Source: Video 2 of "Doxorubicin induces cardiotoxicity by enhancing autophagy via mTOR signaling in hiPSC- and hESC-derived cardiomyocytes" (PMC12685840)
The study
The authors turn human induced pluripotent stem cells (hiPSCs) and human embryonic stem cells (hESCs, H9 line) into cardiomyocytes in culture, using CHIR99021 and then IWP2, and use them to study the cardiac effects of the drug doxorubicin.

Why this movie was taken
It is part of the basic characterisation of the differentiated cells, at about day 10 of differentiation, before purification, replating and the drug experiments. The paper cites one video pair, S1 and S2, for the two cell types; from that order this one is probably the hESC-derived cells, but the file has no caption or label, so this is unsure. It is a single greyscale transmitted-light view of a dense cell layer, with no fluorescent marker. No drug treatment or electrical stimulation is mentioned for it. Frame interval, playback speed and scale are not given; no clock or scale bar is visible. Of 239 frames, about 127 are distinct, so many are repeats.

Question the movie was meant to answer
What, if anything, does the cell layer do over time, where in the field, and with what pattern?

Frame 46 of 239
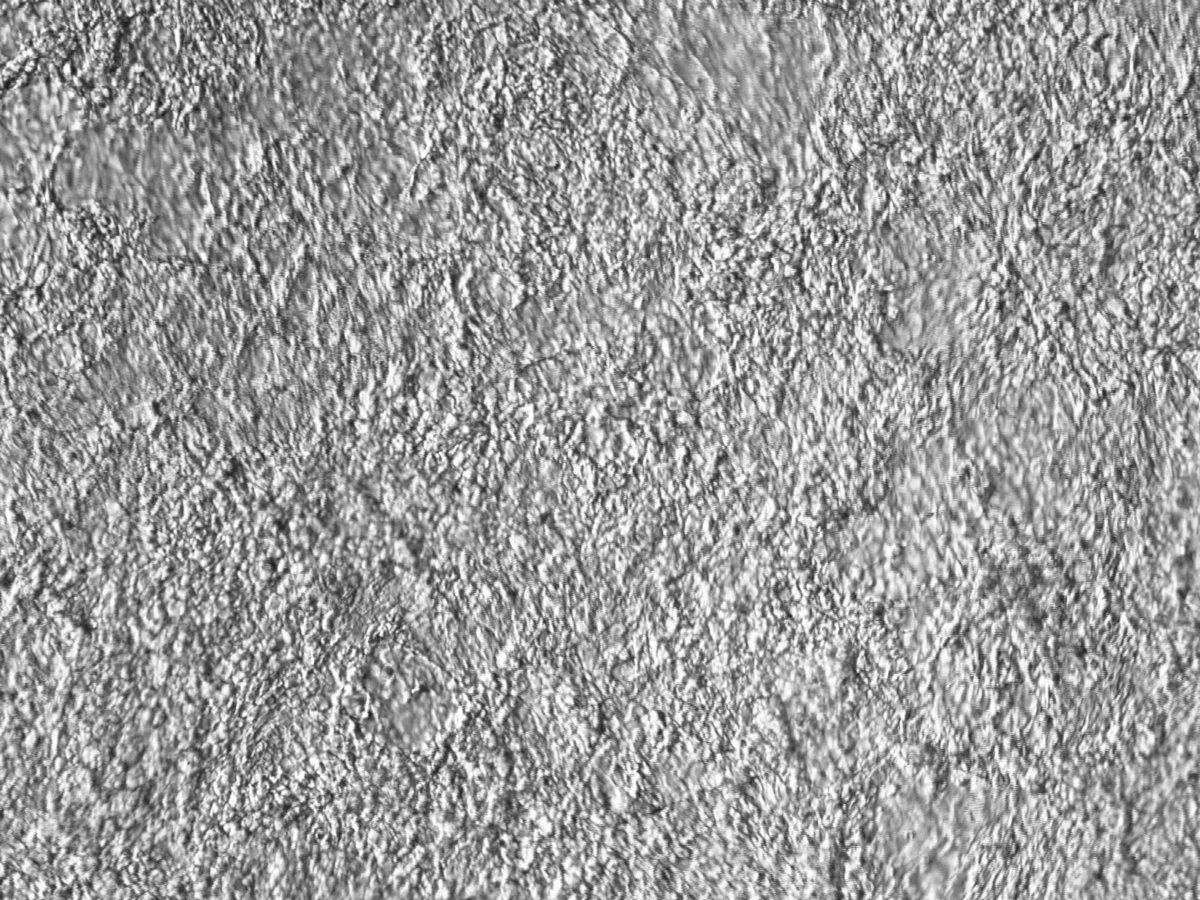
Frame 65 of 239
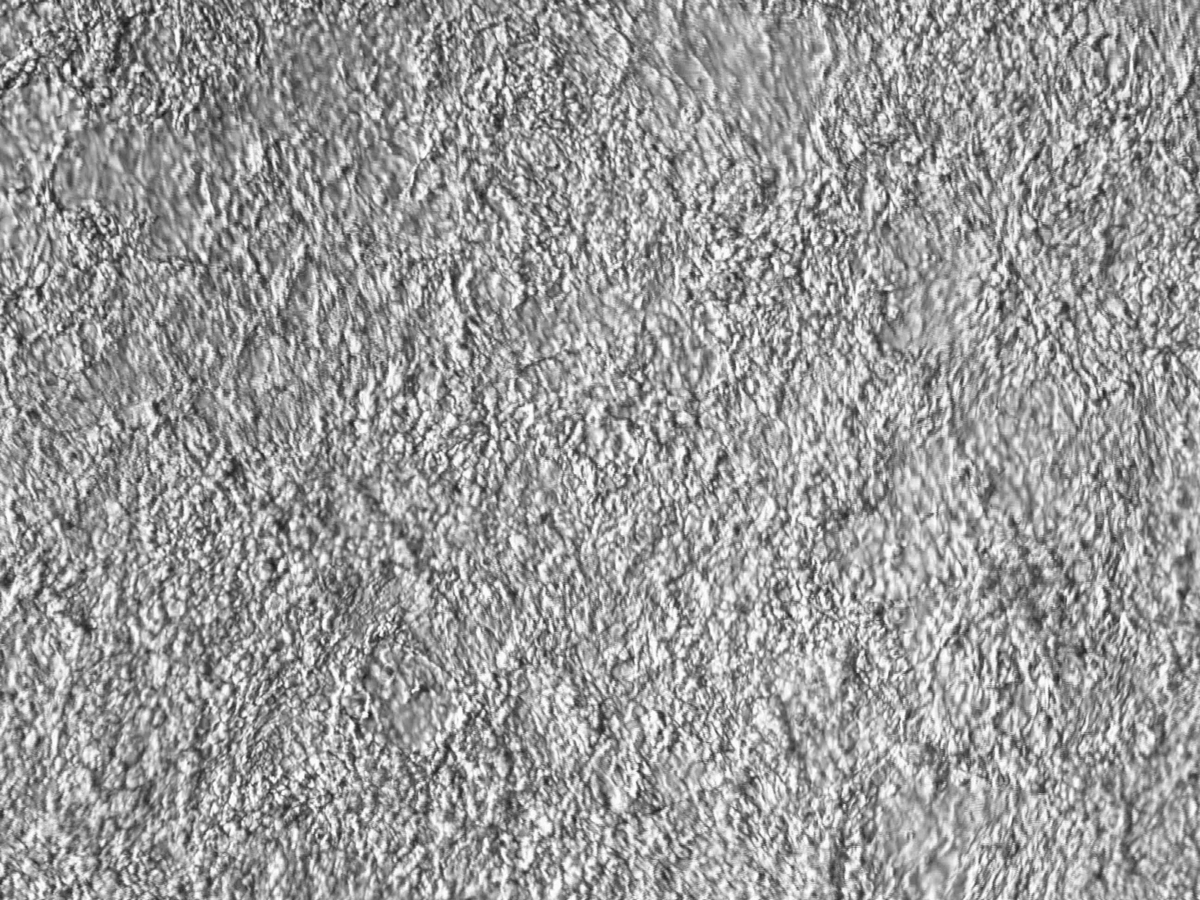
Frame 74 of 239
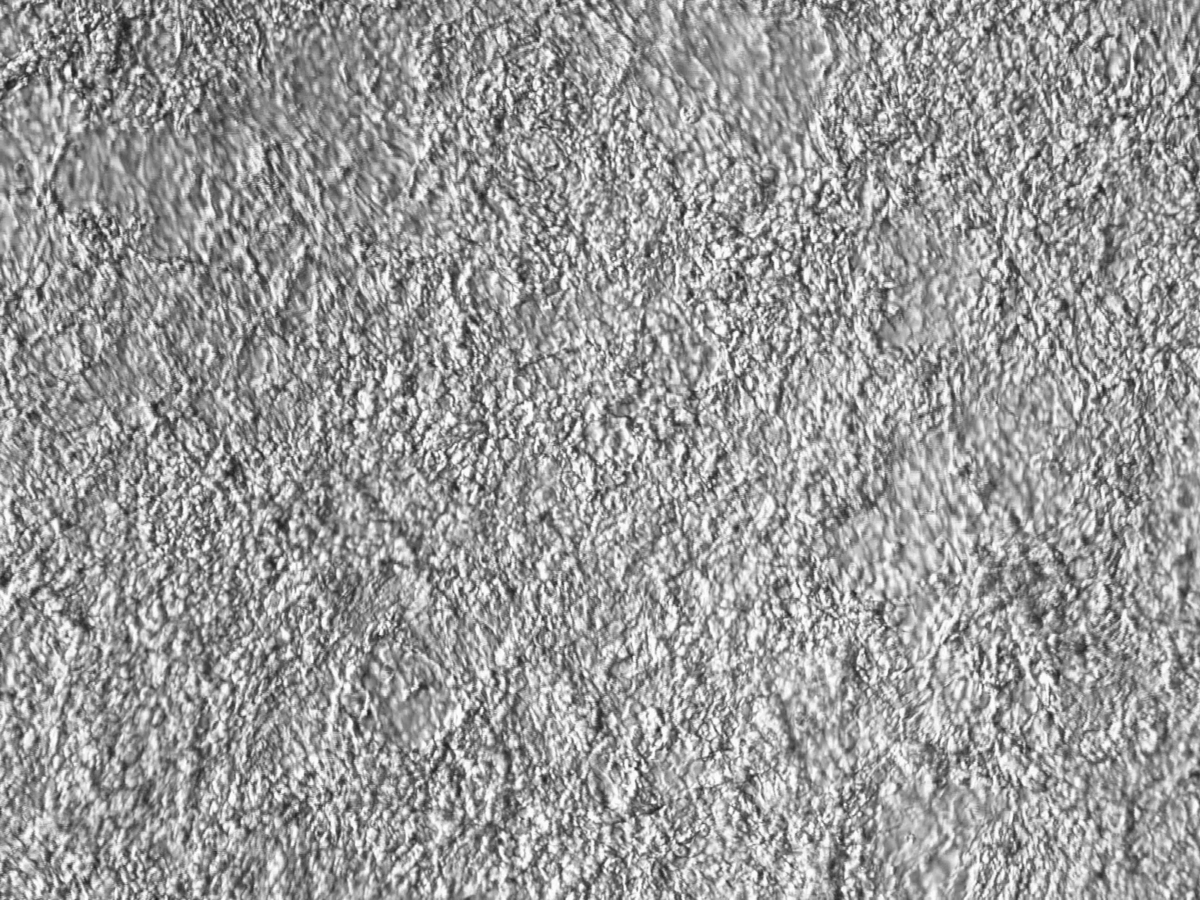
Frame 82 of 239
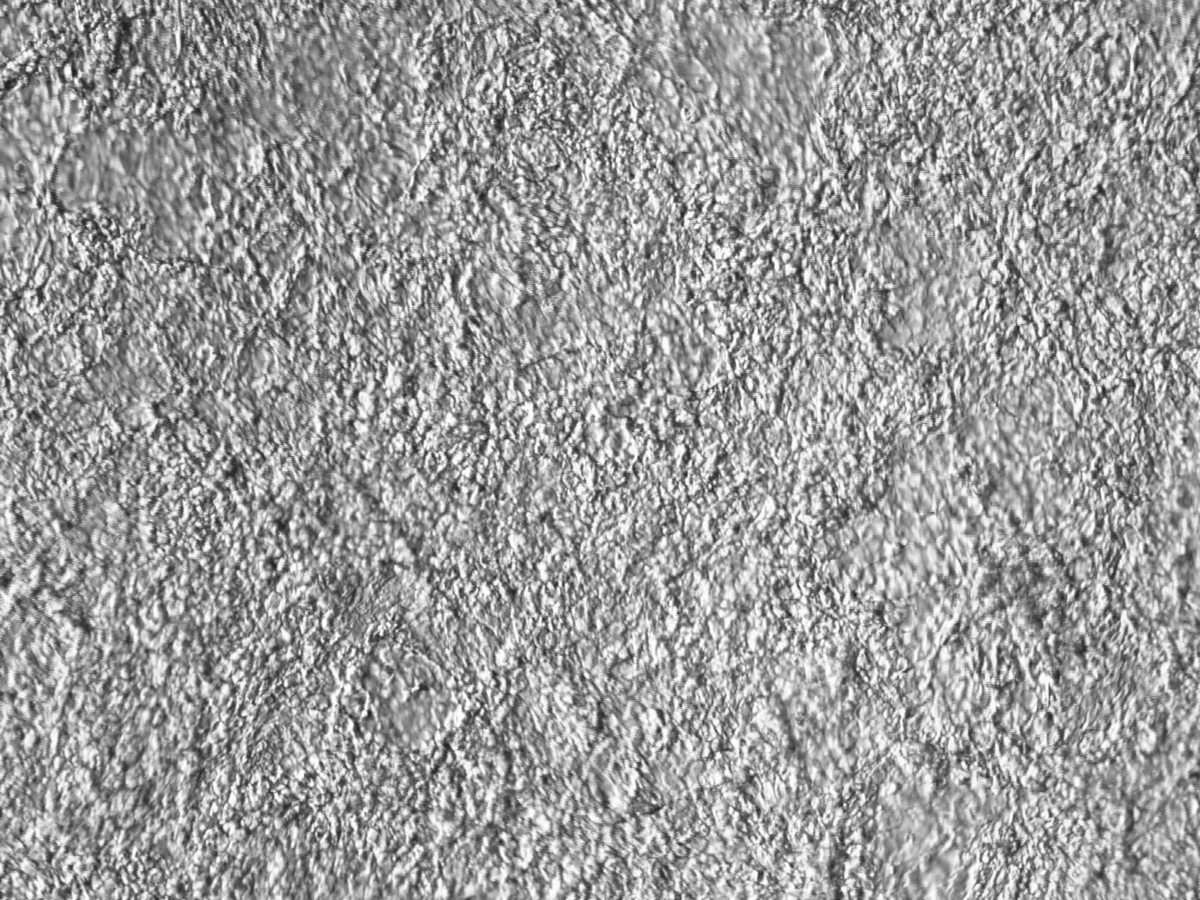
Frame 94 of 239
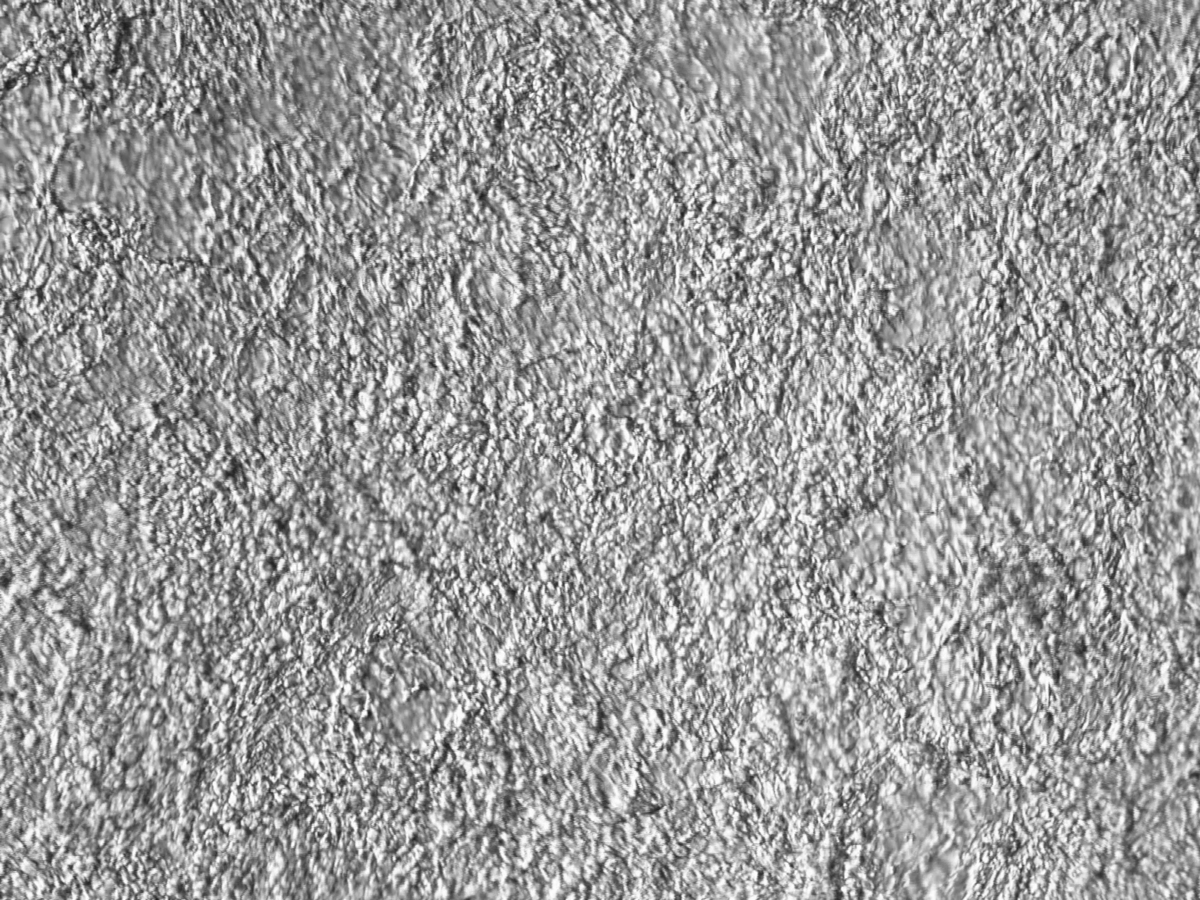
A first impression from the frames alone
Stage of movement shifts gradually across the sheet, by about half a cycle. Seen: the two ends of the sheet shift in opposite directions at many changes. Motion fringes appear at separate moments at the lower edge, between cluster and island, around the right island, and beside the upper-left island. Inference: the distinct moments fit one cycle whose stage changes smoothly along the diagonal, which suggests a slow contraction wave rather than synchronous twitching. Established: immature cardiomyocyte layers conduct slowly through sparse gap junctions, so a long delay is plausible. Passive stretch of one end by the other could also give opposed motion, though a graded order of stages would be harder to get that way. The wave's direction is not resolved.

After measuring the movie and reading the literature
Heart-cell sheet beats as a travelling wave
In one film of a day-10 sheet of human stem-cell heart muscle, neighbouring places reach the same stage of the beat one after another, about half a beat apart from end to end, and the single companion film also shows a travelling contraction; neither film shows what drives it.

What drives the motion is untested: there is no calcium, voltage or gap-junction test, and no time stamp. What is seen is mechanical, in one field, with one companion movie.

Video2 contains 19 real pictures; the rest are repeats. Matched to the first, the tissue moves up to about 5 px, and two components holding 97% of that motion place all 19 pictures around one closed loop. A single standing twitch would trace a line.

The first reader's details hold. The upper-left and lower-right ends move oppositely while the right island between them is near zero. The fringes are interlace combing, present in 19 of 19 pictures, so each picture shows which way tissue is moving. That motion agrees with the loop's prediction at mean r=0.92, its own loop position ranking first in 14 of 19 and within three in all 19. Along a gradient pointing down and right, the stage of displacement rises by 156 degrees and of areal strain by 182 degrees, in 7 of 7 and 6 of 7 steps. 'About half a cycle' is right, though the gradient is steeper downward than the stated diagonal.

Could one end merely drag the other? Simulated elastic sheets matched the observed grading in about 75 of 180 plane waves, 0 of 540 two-domain sheets and 0 of 180 synchronous sheets. The same simulation removed one earlier argument: lack of an amplitude null does not count against drag. It also showed the real strain to be less orderly than ideal waves, with a mid-field plateau. So regions locked at graded lags remain possible, and published sheets show contraction order departing from excitation order. Slow excitation spread is inference.

In 1 of 1 other movies, contraction runs from upper left to lower right over 0.40 of a beat. No synchronous control exists.

Direction and rate in Video2 stay open. Steps between pictures are one or two equal units (0 of 1000 permutations as good), showing a regular beat, but aliasing permits either direction; beat asymmetry and comb size lean opposite ways. Video2 has almost no local rest (3-5% of the cycle), while Video1 thinned to 19 pictures shows 40%. Fast or re-entrant activity, known in hiPSC rings and induced in hESC atrial sheets, could give this; so could long contractions at ordinary rate.

The paper's text reports only spontaneous contraction; Figure 1 and the supplement text add nothing on motion. Contraction waves in such sheets are known, so this is a new case of a known kind.

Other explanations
Passive stretch between two out-of-phase regions: 0.05. For: displacement is non-local and opposed ends occur; also, vertical displacement shows no mid-field amplitude null in simulated two-domain sheets (ratio about 1.0-1.3), so the absence of a null in the data does not exclude this rival as a simple blend calculation had suggested. Against: 0 of 540 simulated two-domain sheets reproduced the phase grading. || Synchronous contraction of an uneven sheet: 0.02. Against: 0 of 180 simulations; an open loop needs two temporal modes. || Several regions with fixed graded lags (phase-locked pacemakers or graded excitation-contraction delay) and no propagating excitation: 0.2. For: the strain plateau, and PMC7511828. Not excluded and not simulated. || Camera, drift or codec artefact: 0.03. For: interlace and repeated pictures are real. Against: opposed motion within single pictures, return to the same loop, comb agreement.

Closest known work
Nearest: PMC7511828 (opened), motion vectors plus field potentials in hiPSC-CM monolayers; spontaneous excitation spreads one way, contraction starts at several sites, waves spread from the paced site, 0.19-0.23 m/s at 44-66 days. Same: label-free spread of contraction in a human stem-cell sheet. Differs: older cells, fast, largely synchronous. Left as new: only that this day-10 field has about half a cycle of mechanical delay and little rest. PMC6895104 (opened): image-correlation maps of contraction origins and mechanical propagation in mouse P19 cardiomyocytes; different cells. PMC7070090 (opened): re-entrant waves in hiPSC-CM rings at about 2-4 Hz and about 2 cm/s; 3D rings, calcium imaging. PMC5509676 (opened): hESC atrial sheets, 5.4 cm/s spontaneous, induced rotors with 312 ms cycle, 0.96 cm/s near the core; voltage, induced. PMC10487143 (opened in part): general review.

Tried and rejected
Treating about 127 frames as distinct (19 are). A period fit directly to file-frame times: R 0.64, within the permutation range (95% level 0.66), several aliases. Raw vertical spectrum for the comb: no clear peak. Direction from beat asymmetry: weak (shortening 0.56-0.59 or 0.41-0.44 of the cycle depending on direction; Video1 0.20). Real rate from comb size: calibrated gain 1.45-1.75, but field interval unknown and late pictures show weaker combs. Absolute speed: no scale or frame rate. Amplitude null as evidence against passive drag: withdrawn, since simulated elastic sheets do not show it in displacement.

